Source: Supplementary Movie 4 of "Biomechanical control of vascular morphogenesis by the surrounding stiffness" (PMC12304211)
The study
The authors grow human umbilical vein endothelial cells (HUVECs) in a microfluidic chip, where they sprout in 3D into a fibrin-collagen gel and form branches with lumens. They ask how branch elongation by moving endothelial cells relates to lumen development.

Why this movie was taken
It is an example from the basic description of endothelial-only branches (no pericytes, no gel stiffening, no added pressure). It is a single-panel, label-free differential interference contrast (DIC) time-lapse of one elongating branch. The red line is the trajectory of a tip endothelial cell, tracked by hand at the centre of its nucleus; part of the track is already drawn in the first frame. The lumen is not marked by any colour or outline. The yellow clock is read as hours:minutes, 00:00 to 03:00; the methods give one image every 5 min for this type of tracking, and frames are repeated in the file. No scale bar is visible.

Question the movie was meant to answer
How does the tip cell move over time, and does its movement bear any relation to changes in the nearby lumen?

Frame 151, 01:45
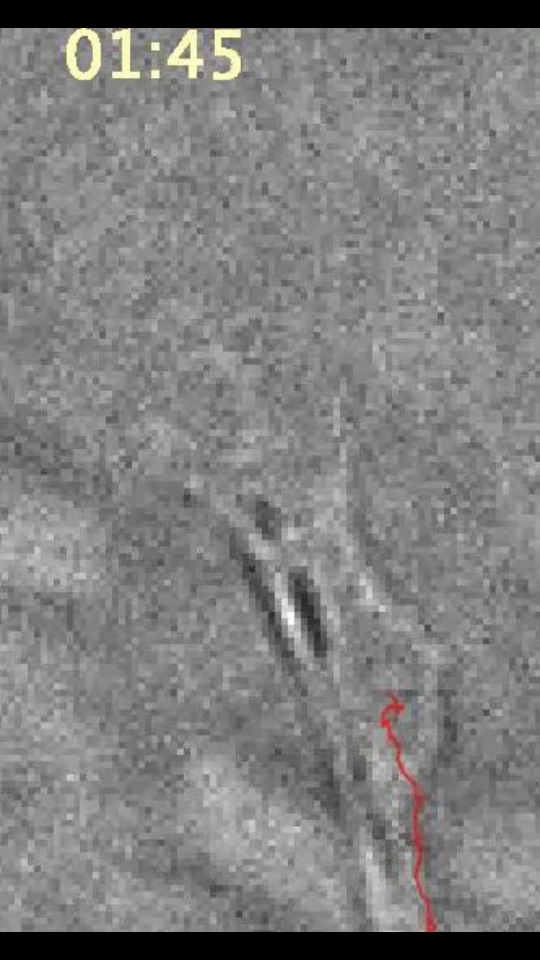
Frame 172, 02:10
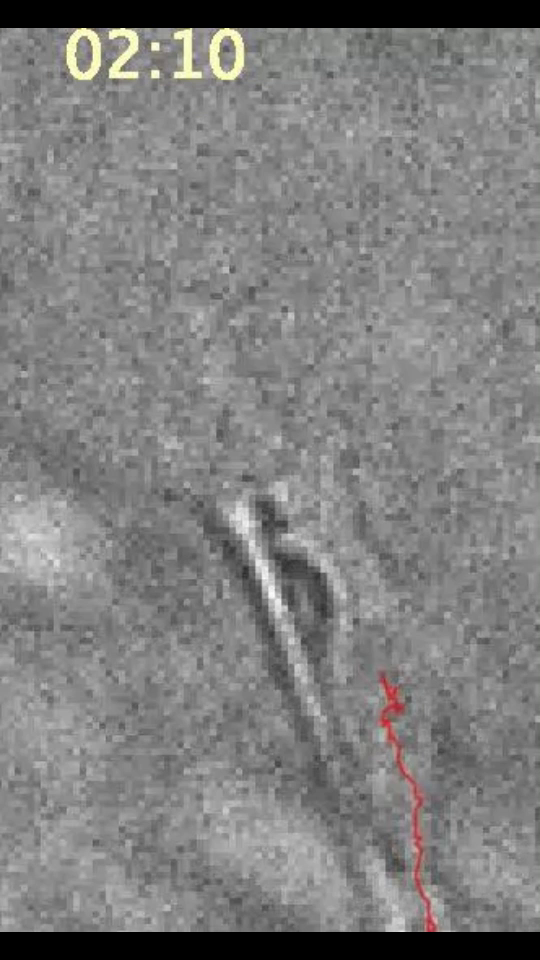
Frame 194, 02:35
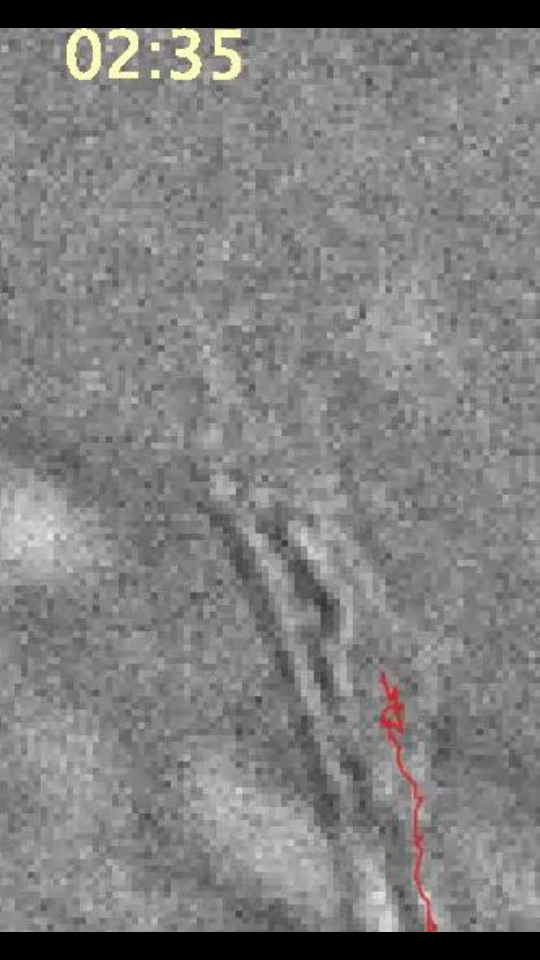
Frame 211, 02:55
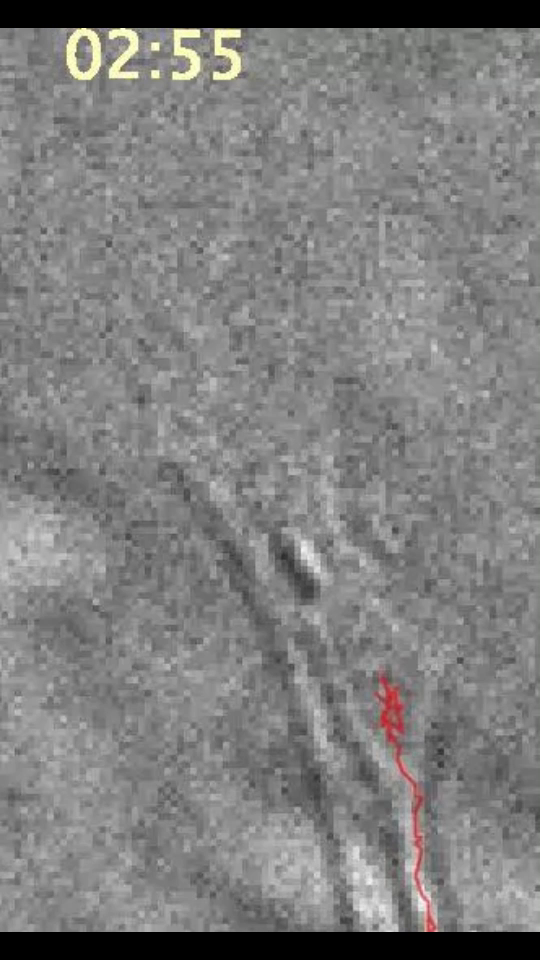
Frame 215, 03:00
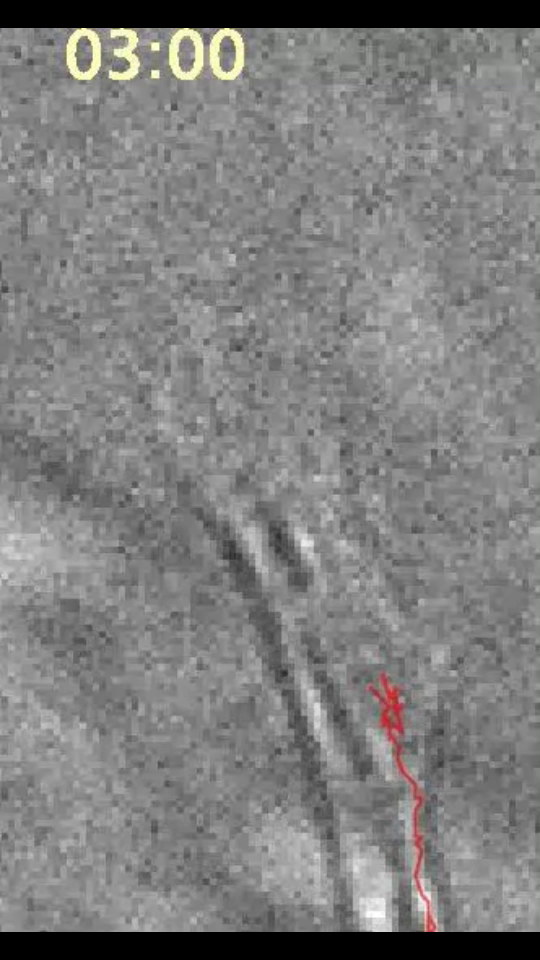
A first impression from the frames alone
The nucleus backs away as the pocket peaks and returns after it divides. Seen: the track reaches its furthest point near 01:55, folds back on itself by 02:05, drops further by 02:20 and moves forward again by 02:55-03:00. The pocket bows toward the nucleus's side by 02:10, slims from 02:20 and is divided by 02:45. Inference: local swelling may displace the nucleus, or a contraction cycle may drive both. Against a simple block, the nucleus stalled at 01:05 before any pocket was visible and still advanced while the pocket first broadened. There is one branch and one hand track, on a blurred nucleus.

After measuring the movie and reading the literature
Tip cell backs up while lumen pocket swells
In one growing vessel sprout, the hand-tracked nucleus of the leading cell slides back while a fluid pocket just ahead of it is large and creeps forward again as the pocket shrinks; the authors had already plotted this for the same branch.

A sprouting vessel must grow longer and hollow out at the same time. The reader noticed that the leading cell's nucleus seemed to back away as a pocket ahead of it reached full size and to return once the pocket had split.

First, what is missing. The key test, labelled nuclei and lumen width followed in many branches, cannot be run on these files. My own retracking of the blurred nucleus failed its control in size: it found 46 of about 82 px of an obvious advance, and only 10-12 px of the 48 px retreat, in the right direction. The claim therefore rests on the authors' hand track: one cycle in one branch.

In that track the nucleus is furthest forward at 01:55, falls back about 48 px by 02:20-02:25 and regains about 39 px by 03:00. The dark pocket is largest from about 02:05 to 02:25 and then shrinks. The retreat begins during pocket growth, not at the peak, and a waist is visible by 02:25. The background does not drift.

Nuclear fall-back with a large lumen appears in 2 of 2 nuclear-tracked example branches, Movies 4 and 5, both chosen by the authors. Return appears in 1 of 2. It is absent in the one non-expanding branch, Movie 6. In Movie 8 the branch tip retreats under pressure and advances after release.

The source paper already contains the finding. Figure 1f is this branch and plots both the fall and the recovery beside the lumen area, although the text says only deceleration. The authors also loaded and released pressure and reported retraction and renewed movement, close to the experiment the reader proposed. Earlier work from this chip showed that pressure-driven stretch inhibits elongation.

Several results cut against a simple link. The nucleus stalled at 01:05 before a pocket was detected, and advanced during first swelling. In Movie 5 the nucleus kept advancing while the lumen grew and fell back on a plateau. One of 11 decelerating cells had a shrunken lumen almost throughout. In stiffened gel, lumen change did not separate decelerating from other cells (p = 0.8691). Endothelial U-turns occur around tips analysed without a lumen, and the deceleration rule itself selects loss of position.

I conclude that the back-and-forth track is real as drawn, that its link to lumen expansion is more likely than not, that a push on the nucleus is untested, and that nothing beyond wording is new.

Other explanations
Shares overlap and are judgements.
1. Local push on the nucleus as the dominant route (about 20%). For: the pocket wall bows to the nucleus's side at 02:10 and a band ahead of the nucleus moves with similar timing. Against: advance during first swelling; Movie 5 fall-back without further area increase.

2. Shared contraction or tension cycle (about 15%). For: retreat begins before the lumen peak. Against: upper background does not move and the left wall has no large coherent backward shift. Contractility is not visible in DIC; untested.

3. Ordinary forward-and-back wandering, coincident with the pocket (about 20%). For: cells move forward, backward and stop; U-turns occur in explants; the deceleration criterion y(T) - y(T+15 min) > 0 selects loss of position; controls and stiffened-gel cells also decelerate. Against: lumen change before deceleration differs between 11 and 11 cells, p = 2.8e-6; pressure load and release gives the pair.

4. Hand-tracking error (about 15% for amplitude, under 10% for the whole reversal). For: retracking recovers only about a quarter of the fall-back; patch matching finds no coherent retreat. Against: the same method underestimates the clear early advance and gives the right signs.

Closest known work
Nearest: PMC12304211 (source, opened): same branch and same curve, called deceleration rather than retreat and return. Left as new: only the wording.
PMC9098626 (opened, passages): imposed intraluminal pressure expands on-chip branches, inhibits elongation through EC stretch and disturbs front-rear polarity and Arp2/3. Same direction; differs in that pressure is imposed, with no spontaneous pocket.
PMC6594931 (opened, passages): U-turns of endothelial nuclei in mouse aortic explant branches, analysed around the tip without a lumen; reversal does not require a lumen.
PMC11841990 (not opened, abstract): hydrostatic pressure and water inflow drive tip cell migration, a contrasting effect.
PMC4654812 (not opened, abstract): tip cell overtaking in models.

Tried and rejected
Stage drift: rejected, upper background still. Independent nuclear retracking: failed its positive control in size, so direction only. Fixed-patch matching over the nucleus: no coherent large retreat, too noisy to exclude one. Pocket threshold before 01:45, at 02:40 and after 02:50: not trusted. My earlier statement that Movie 5 falls back 'as its lumen widens': withdrawn, since Supplementary Fig. 3c shows a plateau in area at that time. Search for a lumen or vacuole pushing the endothelial nucleus: no closer hit in the listed results. Fig. 3 image: refused, no calls left.

